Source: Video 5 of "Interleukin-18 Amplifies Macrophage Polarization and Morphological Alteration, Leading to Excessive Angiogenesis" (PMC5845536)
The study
The authors treat mouse macrophage-like RAW264.7 cells with cytokines, culture them with mouse endothelial b.End5 cells on Matrigel (a gel on which endothelial cells can form tube-like structures), and ask how macrophages affect tube formation.

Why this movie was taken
It is a high-magnification view of one selected field from Video 1, made to look at individual cells. The macrophages were treated with IL-10 (10 ng/mL) plus IL-18 (100 ng/mL) for 24 h before coculture. Red is PKH26, a dye labelling macrophages; green is PKH67, labelling endothelial cells; yellow is where the two colours overlap. A grey image lies underneath; the paper does not describe it. Source recording: z-stacks every 10 min over 16 h, original magnification 200x. A title card comes first; the clock printed in the frames is in hours and minutes, and the last frame reads 8h00m. Scale bar probably 10 µm (as in the matching figure). Arrows and words on the frames are the authors' own annotations.

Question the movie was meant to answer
How do individual treated macrophages move, change shape and behave relative to endothelial cells over time?

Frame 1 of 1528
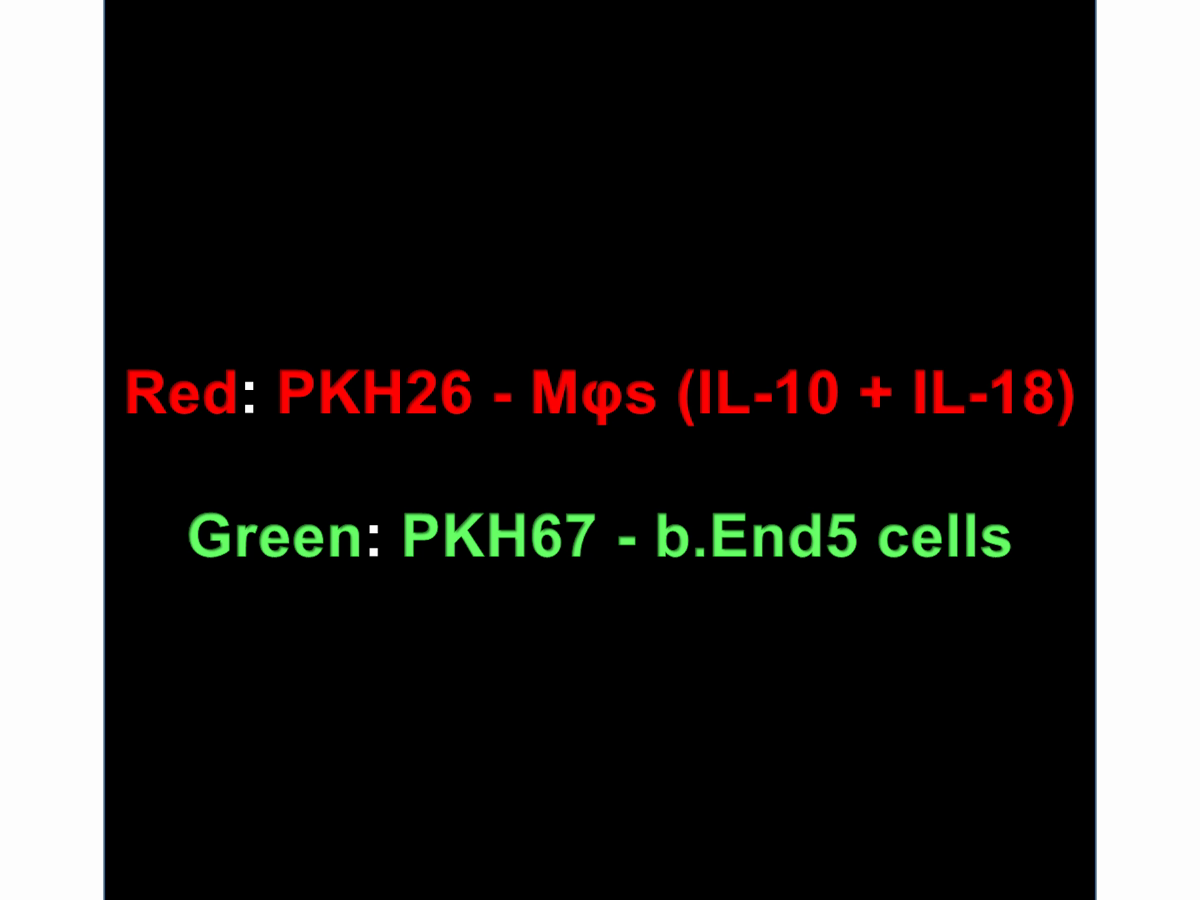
The system is a two-cell coculture: RAW264.7 macrophages, conditioned for 24 h with IL-10 plus IL-18, share Matrigel with b.End5 brain endothelial cells. On this laminin-rich matrix, endothelial cells generally attach through integrins, pull on the gel and one another with actomyosin, and line up into cords within hours. Macrophages crawl by extending actin-rich protrusions; they can influence cords by secreting factors such as VEGF or proteases, by touching endothelial cells and bridging them, or by engulfing debris. IL-10 typically pushes macrophages toward an anti-inflammatory, repair-like state, and IL-18 may modify that programme; the experiment asks what such cells then do beside endothelium.

PKH26 marks the macrophages and PKH67 the endothelial cells. Both dyes insert into membrane lipids, so they report a cell's origin, not its gene expression or activation state. Where the two signals coincide, the cells might be stacked in depth, tightly apposed, exchanging membrane, or one might have engulfed part of the other; overlap alone would not show fusion or a change of identity.

This opening frame is only the title card naming the labels and treatment. It shows no cells, so their starting shape, spacing and contacts remain unknown.

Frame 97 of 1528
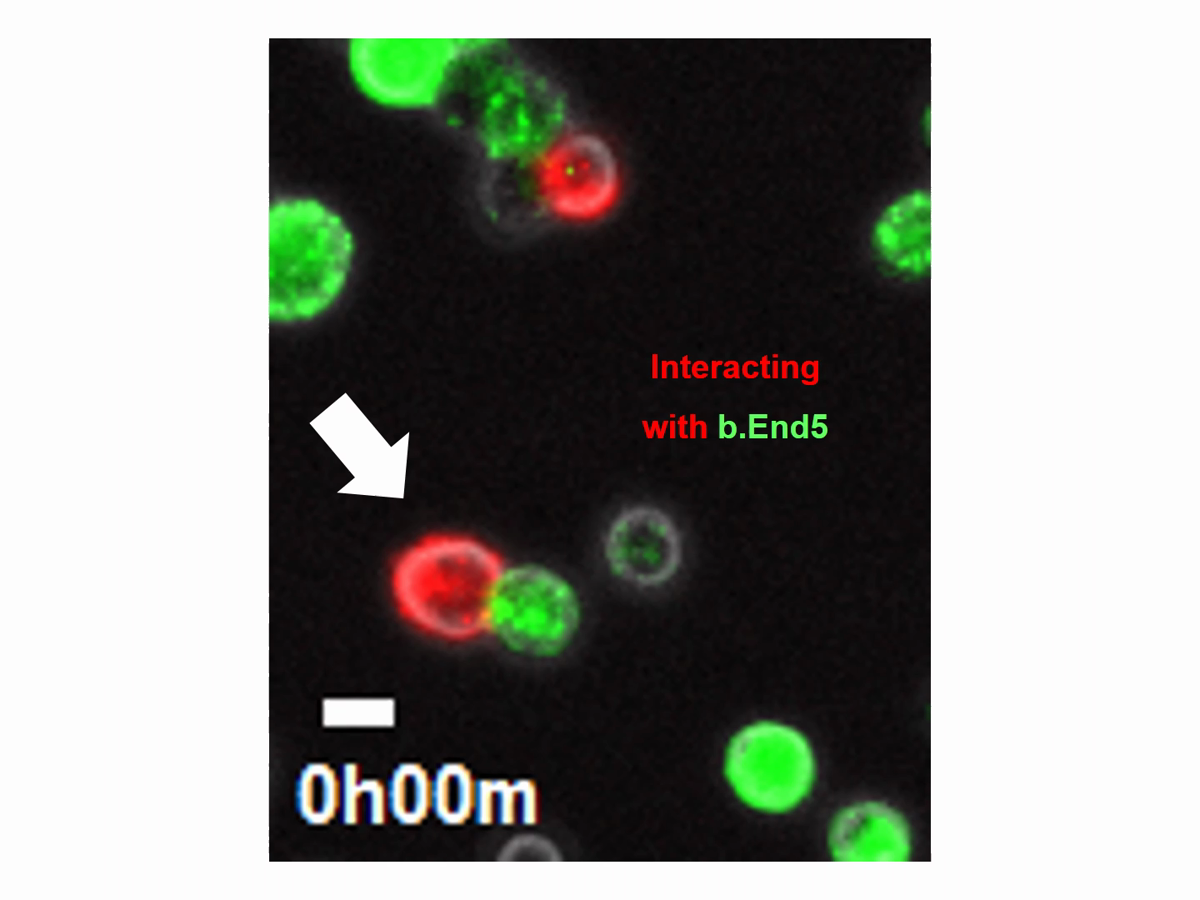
At the start of the clock the coculture has only just been seeded, and both cell types are still in their rounded, suspended-like form: none has flattened or sent out a long process. Integrin adhesions and the actin-driven spreading that follows have probably not yet matured, so cortical tension keeps the cells near-spherical.

Two PKH26-labelled macrophages already touch endothelial cells. The arrowed one, slightly oval, abuts a single b.End5 cell, and the other sits at the end of a small endothelial cluster. The authors call the first pair "interacting", but a single time point cannot separate active adhesion from chance settling. The narrow dye overlap at their border fits close apposition or partial stacking; it does not show membrane transfer or engulfment. The other macrophage already holds a compact PKH67 spot inside its outline, clear of the cluster. It may have picked up endothelial membrane, debris or free dye aggregates before imaging began, so later spots in macrophages need not all come from contacts seen here.

PKH67 is even in some endothelial cells and speckled in others, probably reflecting uneven loading and internalised membrane. A few outlined cells carry little dye, so their identity is uncertain.

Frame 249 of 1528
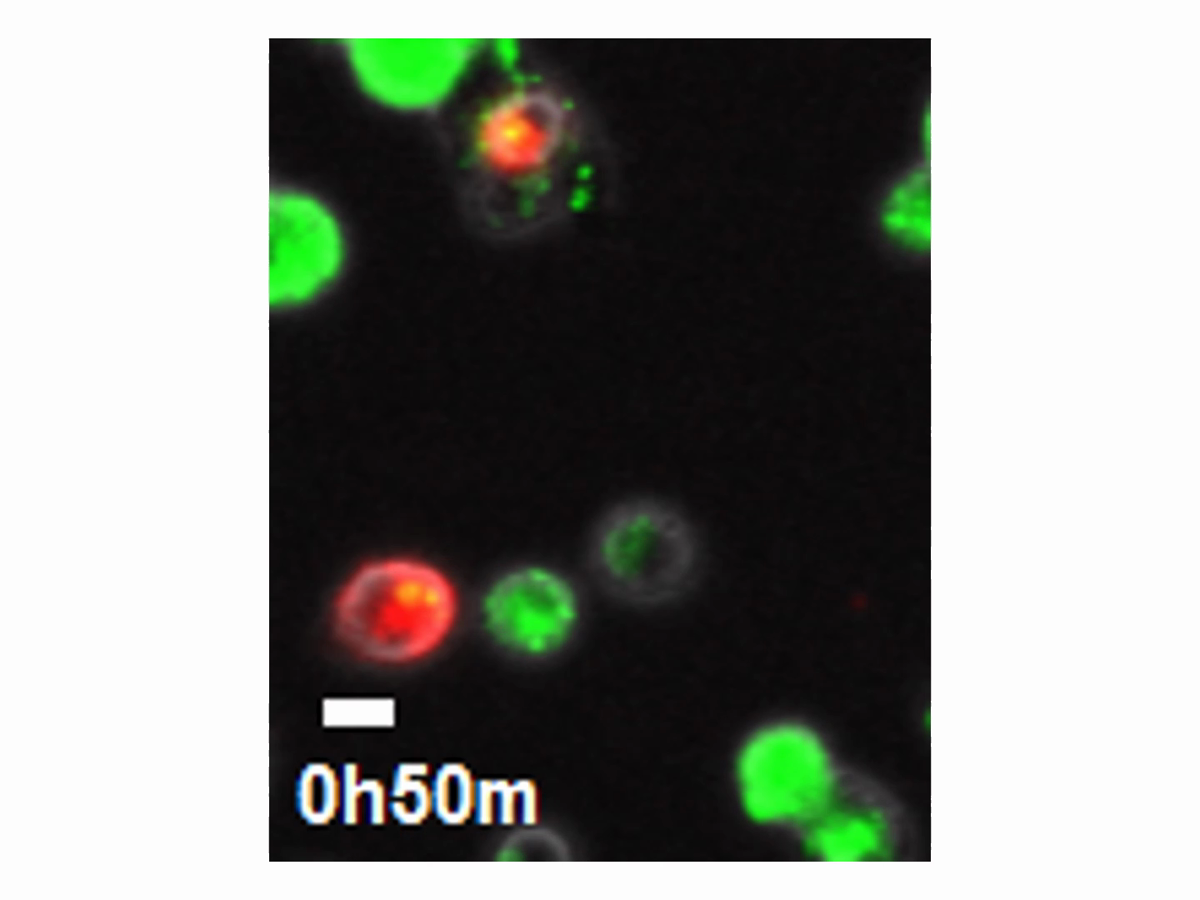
The arrowed macrophage holds its b.End5 partner for about 40 minutes, then lets go and moves a few micrometres away by 0h50. It probably leaves with endothelial membrane: dye overlap broadens at the contact by 0h10, resolves into a spot just inside the macrophage, and persists as two spots after a clear gap opens. Stacking at the border cannot explain overlap that travels with the macrophage. The b.End5 cell remains whole, so nibbling of membrane (trogocytosis) or uptake of shed vesicles fits better than engulfment of a whole cell, though passive dye transfer is possible. This strengthens the case for exchange that the first time point could not make.

The second macrophage moves onto the endothelial cluster, where its overlap could still be stacking. Around it, PKH67 puncta disperse within a broader, fainter outline, suggesting that an endothelial cell is flattening. Another endothelial pair has come into contact and one partner is spreading, consistent with adhesions maturing, but no cords have formed.

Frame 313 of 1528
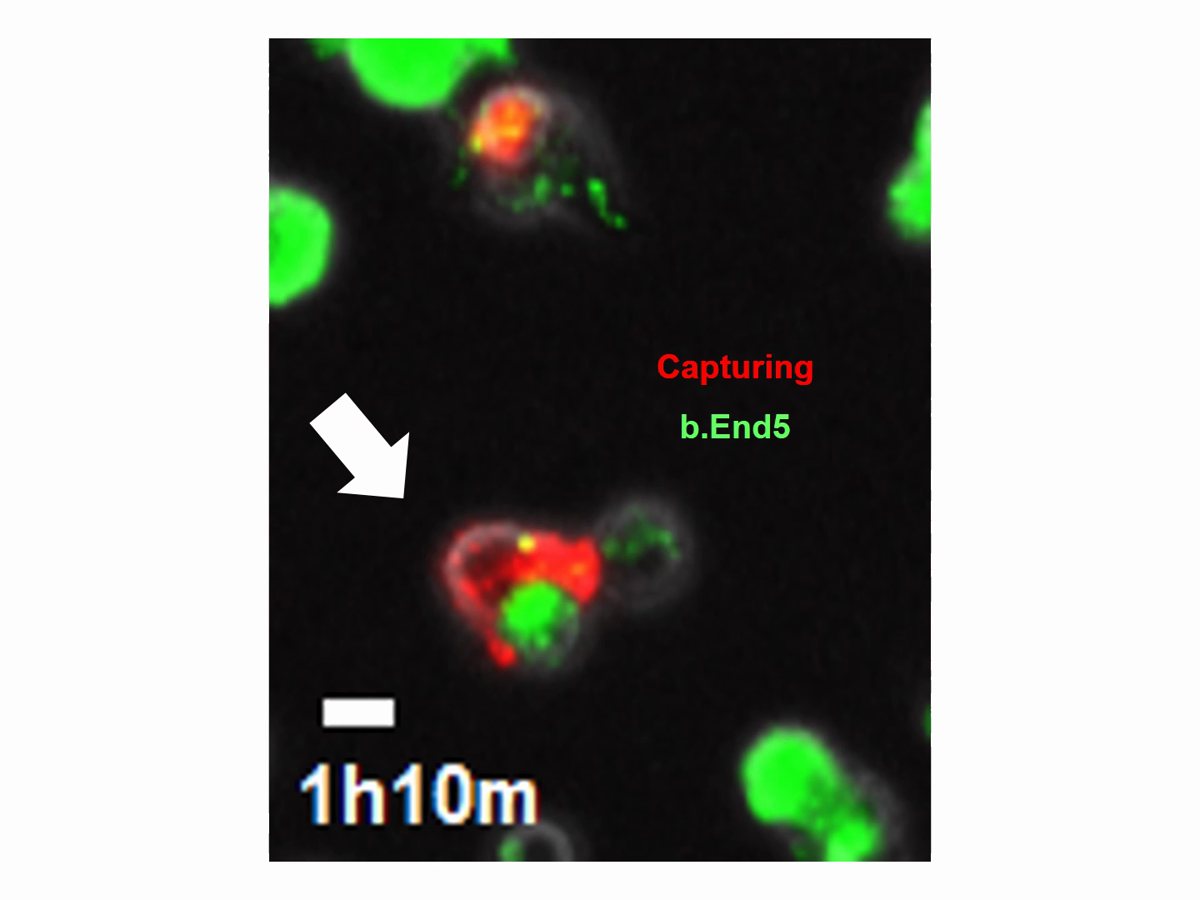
The macrophage returns to the b.End5 cell it had just released and begins to wrap around it. The endothelial cell stays almost in place while the macrophage closes the gap by 1h00 with a concave front. By 1h10 it has pushed lobes along two sides, resembling an open phagocytic cup. Such shapes are generally built by actin polymerising around an adhesive contact, so this is active grasping rather than chance settling. The authors' "capturing" fits, but the endothelial cell's far edge remains outside, so engulfment is incomplete. Tight wrapping or crawling partly over it also remains possible.

The captured cell's PKH67 gathers on the side facing the macrophage, perhaps because membrane or vesicles are pulled toward the contact. The macrophage keeps a bright overlap spot away from this contact, further supporting internalised endothelial material. One lobe also reaches the neighbouring dim cell.

Beside the second macrophage, the spreading endothelial cell tapers, with puncta entering its tip, suggesting it is polarising.

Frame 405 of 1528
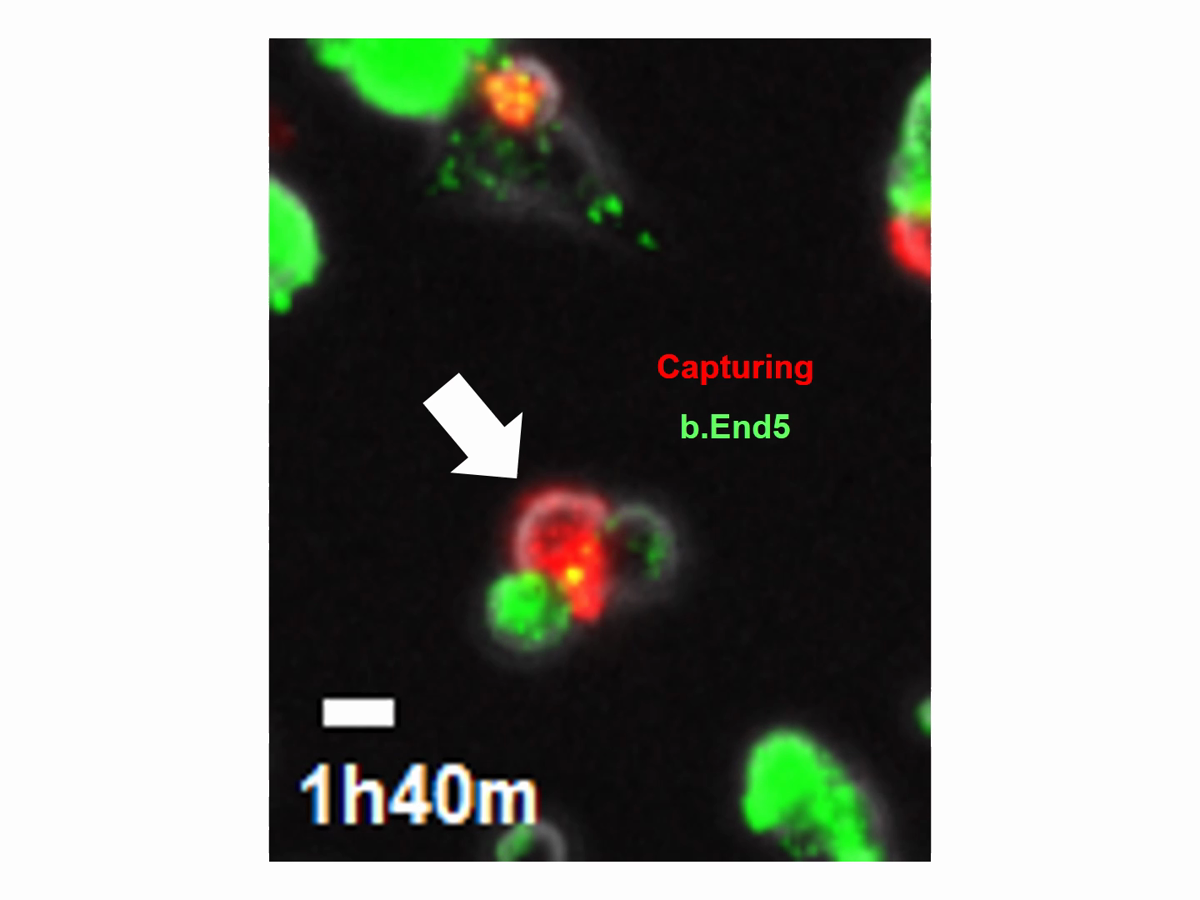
The macrophage loosens its grip without engulfing its b.End5 partner, so the cup described earlier now looks like a transient embrace rather than committed phagocytosis. The lobe touching the dim cell withdraws by 1h20 and reaches out again by 1h30, while the arm around the captured cell retracts. By 1h40 the macrophage has rounded up, shifted against the dim cell and pushed a blunt protrusion between its two neighbours. The captured cell remains whole and touching, so adhesion outlasts the wrapping. Repeated actin-driven extension and contractile withdrawal probably let the macrophage probe both cells; a complete "eat me" signal may be missing. Its bright overlap spot persists and moves into the side bearing the new protrusion, as an internal vesicle would.

The second macrophage moves toward the brightly labelled endothelial cluster, its overlap now granular; uptake is possible, but stacking is not excluded. The spread cell beside it lengthens its punctate, tapered process, supporting polarisation. Another macrophage enters view beside an endothelial cell.

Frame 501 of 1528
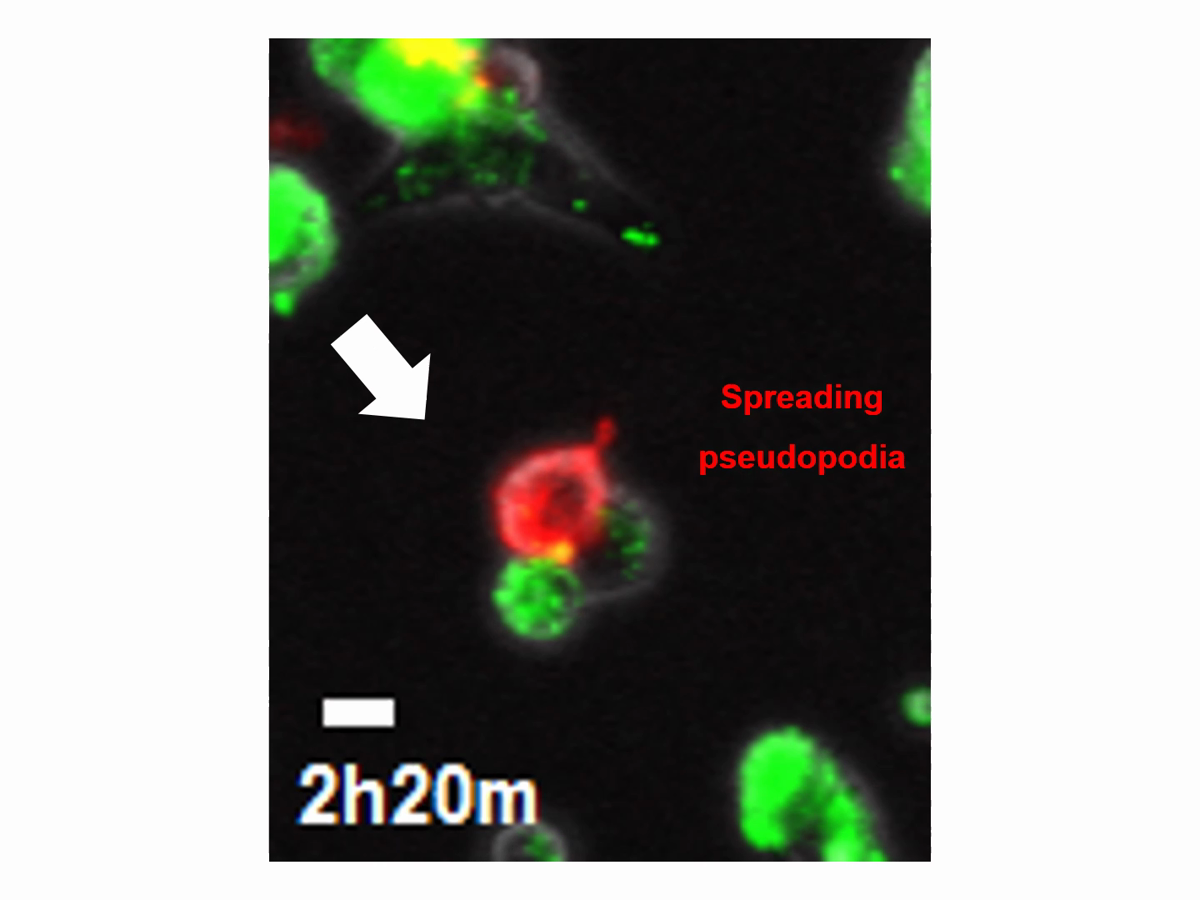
The macrophage shifts from gripping its partner to probing the open gel, still without letting go. By 1h50 it extends a tapered pseudopod away from the dim cell. At 2h00 it drapes over the partner again, with one lobe down the far flank and its blunt front still between the two neighbours, a shallow embrace that is gone by 2h10, when the cell is compact. By 2h20 a thin, knob-tipped process points elsewhere. Such turnover suggests that local actin bursts and contraction are sampling directions, with no stable leading edge yet. The overlap spot stays compact inside the macrophage until 2h10 and by 2h20 lies at the b.End5 contact, so its position alone no longer separates an internal vesicle from membrane at the junction.

The dim cell, probably endothelial given its PKH67 puncta, flattens and extends an edge to the captured cell, so the two now touch beside the macrophage. Whether the macrophage promoted this is unknown.

The spread endothelial cell gains a second corner; its concave edge suggests tension between adhesions. Beside it, PKH26 overlap shifts onto the bright cluster, but the round outline stays, so that outline may belong to a different cell. The third macrophage leaves view, its endothelial neighbour remaining.

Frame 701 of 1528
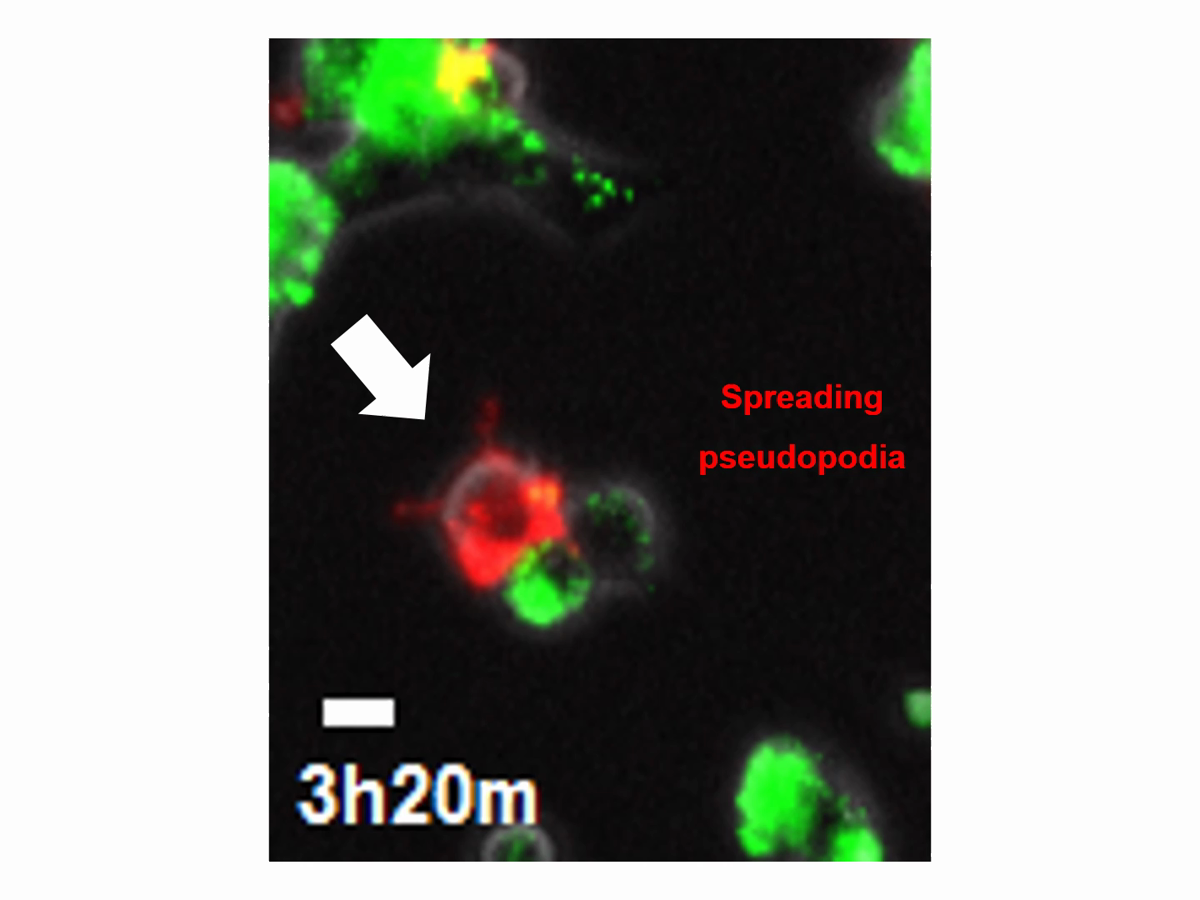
The macrophage grips its b.End5 partner a second time and again fails to engulf it. It sends out opposing protrusions by 2h30, then curves around the partner, with lobes flanking it at 3h00. By 3h10 these lobes have withdrawn, and by 3h20 two thin processes probe the gel away from the endothelial cells. The partner remains whole and outside, so this looks like repeated actin-driven grasping and release, probably without a signal strong enough to close a phagocytic cup.

At 3h10 overlap appears both at the contact and deeper in the macrophage; at 3h20 a spot remains in the side facing the dim cell, clear of the captured cell. That again favours carried endothelial material, although overlap with the dim cell is possible. The captured cell's PKH67 becomes lopsided, perhaps through vesicle redistribution.

The dim cell rounds somewhat but keeps a thin edge toward the captured cell. The spread endothelial cell broadens its tapered end, and its concave edge now reaches a rounded neighbour, suggesting early bridging under tension rather than an established cord.

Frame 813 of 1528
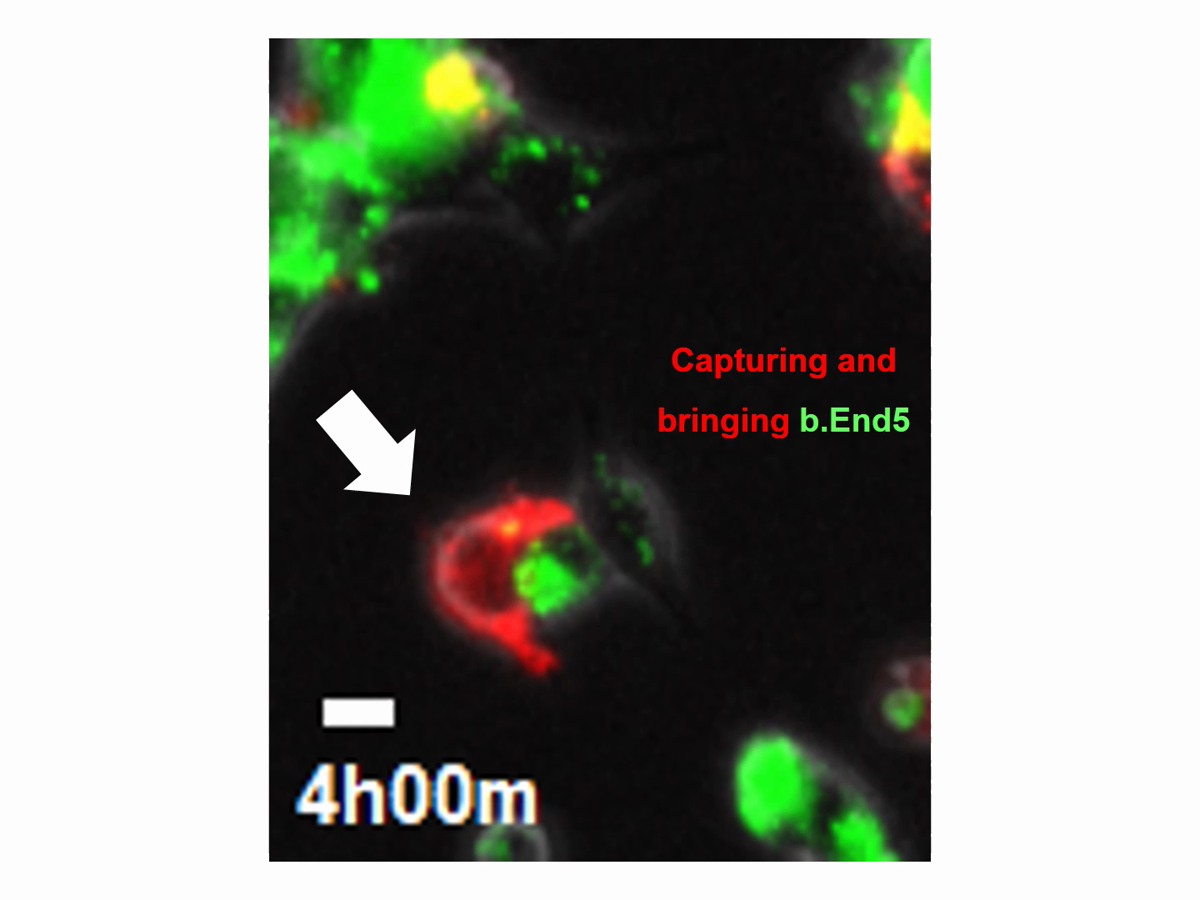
The macrophage commits to a direction, then swings back and cups its b.End5 partner a third time. At 3h30 one probing process has become a long, knob-tipped pseudopod; by 3h50 most of the cell body has shifted toward that side, probably as contraction pulls it toward new adhesions. An arm stays on the partner, and by 4h00 the body has returned and two arms embrace the cell. The partner barely moves, so "capturing" fits but "bringing" is not yet shown. Its PKH67 again gathers on the gripped side, and its far side remains open.

A compact overlap spot lies in the macrophage at 3h30 and, at 4h00, at the base of one arm, clear of the partner, favouring carried endothelial material.

The dim cell becomes spindle-shaped, with thin extensions from both ends, suggesting endothelial polarisation. The spread cell extends a finer process, and its rounded neighbour flattens into the cluster. Another macrophage now overlaps a separate endothelial cell; stacking or uptake could explain this.

